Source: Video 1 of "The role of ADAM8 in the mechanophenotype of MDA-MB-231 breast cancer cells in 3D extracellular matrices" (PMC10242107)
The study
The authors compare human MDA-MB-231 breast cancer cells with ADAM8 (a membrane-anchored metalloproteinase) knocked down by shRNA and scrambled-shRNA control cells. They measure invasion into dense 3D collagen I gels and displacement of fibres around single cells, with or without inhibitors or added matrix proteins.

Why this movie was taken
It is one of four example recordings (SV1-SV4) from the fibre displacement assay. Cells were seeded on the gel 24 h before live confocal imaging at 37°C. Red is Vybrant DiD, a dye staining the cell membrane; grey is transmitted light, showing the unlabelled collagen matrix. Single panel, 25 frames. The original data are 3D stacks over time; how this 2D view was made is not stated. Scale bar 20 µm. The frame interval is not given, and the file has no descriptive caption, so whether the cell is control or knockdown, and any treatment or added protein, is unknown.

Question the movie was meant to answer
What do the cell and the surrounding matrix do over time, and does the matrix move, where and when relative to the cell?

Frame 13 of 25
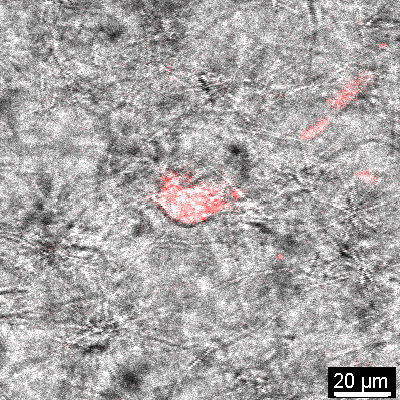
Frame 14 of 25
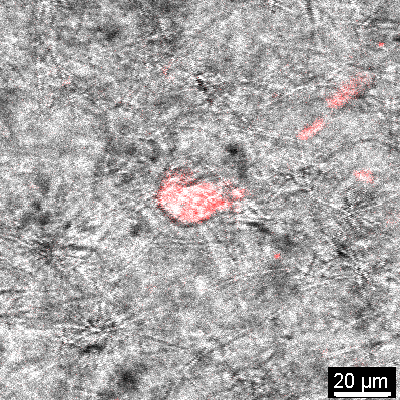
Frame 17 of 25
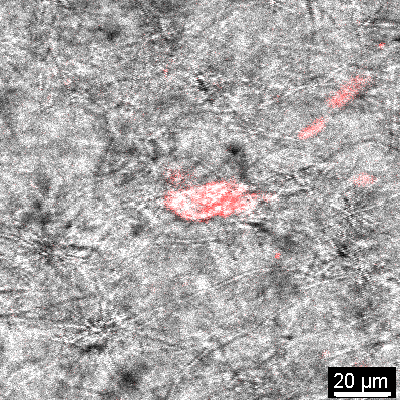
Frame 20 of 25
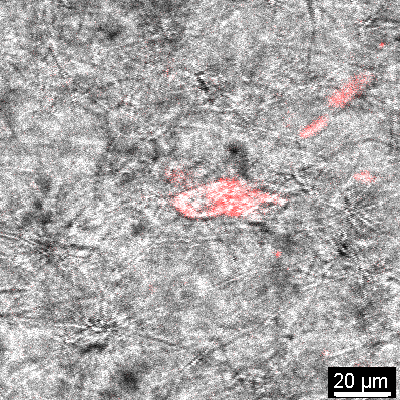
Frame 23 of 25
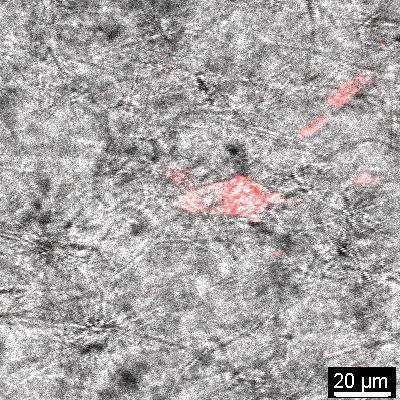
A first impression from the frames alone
A DiD-positive patch stays at the abandoned taper after the cell body leaves. Frames: the taper is continuous with the body through about frame 14, then appears as a separate faint, granular patch from about frame 15. It stays in place through frame 25 while the body moves away. Established knowledge: migrating cells can leave retraction fibres, migrasomes or torn membrane. Inference: the cell may have shed a membrane piece several micrometres wide, large for a single migrasome, so it may be a cluster, a torn adhesive foot or a cytoplast-like fragment. It could also be an out-of-plane part of another cell that only overlapped the taper. An ADAM8-bearing remnant would carry surface protease to a fixed site, but that is speculation.

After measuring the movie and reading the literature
Crawling cancer cell leaves membrane patch behind
In one recorded breast cancer cell, a dye-labelled piece of the flank about 6 by 12 micrometres stayed put in the collagen for about 50 minutes while the body moved on, but this 2D view cannot show whether the piece had broken off or was still tethered.

What cannot be settled comes first. Whether the patch is cut off from the cell needs the 3D stack, and what it contains needs labels; neither is available. Everything below rests on one patch in one cell.

The movie shows a control (ADAM8-positive) cell in pure collagen over 120 min, about 5 min per frame. Up to frame 14 the patch is the blunt upper taper of the cell. From frame 15 the body slides right and the patch stays. It keeps a dye signal of 26-32 over a background near 1, its centroid stays within 1.7 µm, and the body's rear edge moves about 14 µm. It measures about 6 x 12 µm (rescaled with).

The first reader's statement that it is separate from frame 15 is too strong. Compared with what blur alone predicts, there is extra dye between patch and body until about frame 19. From frame 20 on there is little or none, though the gaps are mostly so narrow that the test is weak. Only frames 24 and 25 show a clear dip.

Could it be another object lying there all along? The site carries signal in most early frames, which fits that idea. But at frame 6 it is almost empty, while a fixed object elsewhere is unchanged. Frame 8 also dips, less convincingly. I put this rival at about 8%.

Do other cells do it? No other movie shows a broad patch (0 of 3). In SV2, a knockdown cell, a smaller spot appears behind the rear at frames 5-8 and stays to frame 25. SV3 and SV4 contain too much dye speckle to judge small spots. In SV4 a piece that looked almost cut off was rejoined, a direct warning against reading a gap as severing.

My reading is a rear or flank process held back in the collagen (about 87% that it belongs to this cell), with severed (40%) and still tethered (47%) close to even. That adhesion holds it is inference. A special role for ADAM8 has no support.

The source text, figures and supplement I examined do not mention it. Leaving membrane during migration is known: the nearest paper opened shows fibroblasts leaving membrane tracks, also in 3D collagen, and breast cancer cells leave vesicle trails. What remains new is one larger-than-migrasome example, of modest interest.

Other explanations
1) Out-of-plane or thin process still connected: about 47%, slightly ahead of severing. For: link above blur to about frame 19, SV4 reconnection. Against: nothing above blur at the end. Needs the z-stack.

2) Another cell or debris overlapping the taper: about 8%. For: other stationary dye-positive objects of similar or larger size exist in this field (persistent objects of 291, 472 and 1054 px off the path), and the site has signal in most early frames. Against: near-empty at frame 6 while the upper-right object shows no dip; such objects are sparse (0.2 per 4000 px). Rests mainly on one frame.

3) Optical, overlay or repeated-frame artefact: about 2%. Against: far above background, does not move with the body, no repeated frames, body and control signals stable. The overlay does exaggerate granularity.

4) Single migrasome: about 3%, within the severed share or tethered by a retraction fibre. Against: 6 x 12 µm versus 0.5-3 µm. A cluster is not excluded.

5) Large anucleate, cytoplasm-containing fragment: part of the severed share; no nuclear label. Transmitted light in the patch mask does not change (149-158 throughout) and is dimmer than the body (180-189), which gives no positive sign of cell contents.

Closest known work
Nearest: PMC10431708 (opened, passages). Migrating cancer-associated fibroblasts leave stable membrane tracks on glass, and membrane is also seen along their path in 3D collagen. Same: stationary membrane along a migration path in collagen. Different: fibroblasts, thin branched tubules. What is left as new here is only one example of a single broad patch (6 x 12 µm) at the flank of one MDA-MB-231 cell, with severing unproven.

PMC9091308 (opened, passages): MCF10CA breast cancer cells leave CD9-positive protrusions and vesicles as trails. Same: breast cancer cells leave membrane. Different: cell line, mainly 2D live imaging, small vesicles and filopodia, hyaluronan.

PMC11473597 (opened, passages): migrasomes (0.5-3 µm) and retractosomes (50-250 nm) on retraction fibres. Same: migration-dependent remnants. Different: much smaller.

PMC7564980 (opened, passages): SEM of MDA-MB-231 on collagen and Matrigel with microvesicles. Same line; fixed cells, no rear process followed in time.

PMC6863396 (opened, passages): 3D rear retraction with few small retraction fibres; a contrast.

PMC9950420 (not opened, search result only): retraction-fibre swellings become migrasomes.

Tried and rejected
Drift as the cause: about 1 px or less in frames 15-25, rejected.
Upper versus lower edge width as a focus test: inconsistent, not used.
First remnant detector: missed the SV2 remnants visible by eye, so its negatives were discarded. Relaxed detector: finds the SV1 patch (566 px) but still misses the SV2 rear spot and gives small candidates in SV2, SV3 and SV4. Followed up: the SV2 candidate (y114, x270) and SV3 candidate (y188, x239) rise only in late frames, as front protrusions would; the SV4 spot (y88, x250) is present from frame 1; the others are weak. None is counted. The null shows SV3 and SV4 are too speckled.
My first claim of a resolvable link to frame 23 was narrowed to about frame 19 after the blur test.
A check's scale bar length was corrected in a check.
Ten literature searches (limit) found no closer match; searches for melanoma fragments, integrin shedding and cytoplasts returned nothing usable.

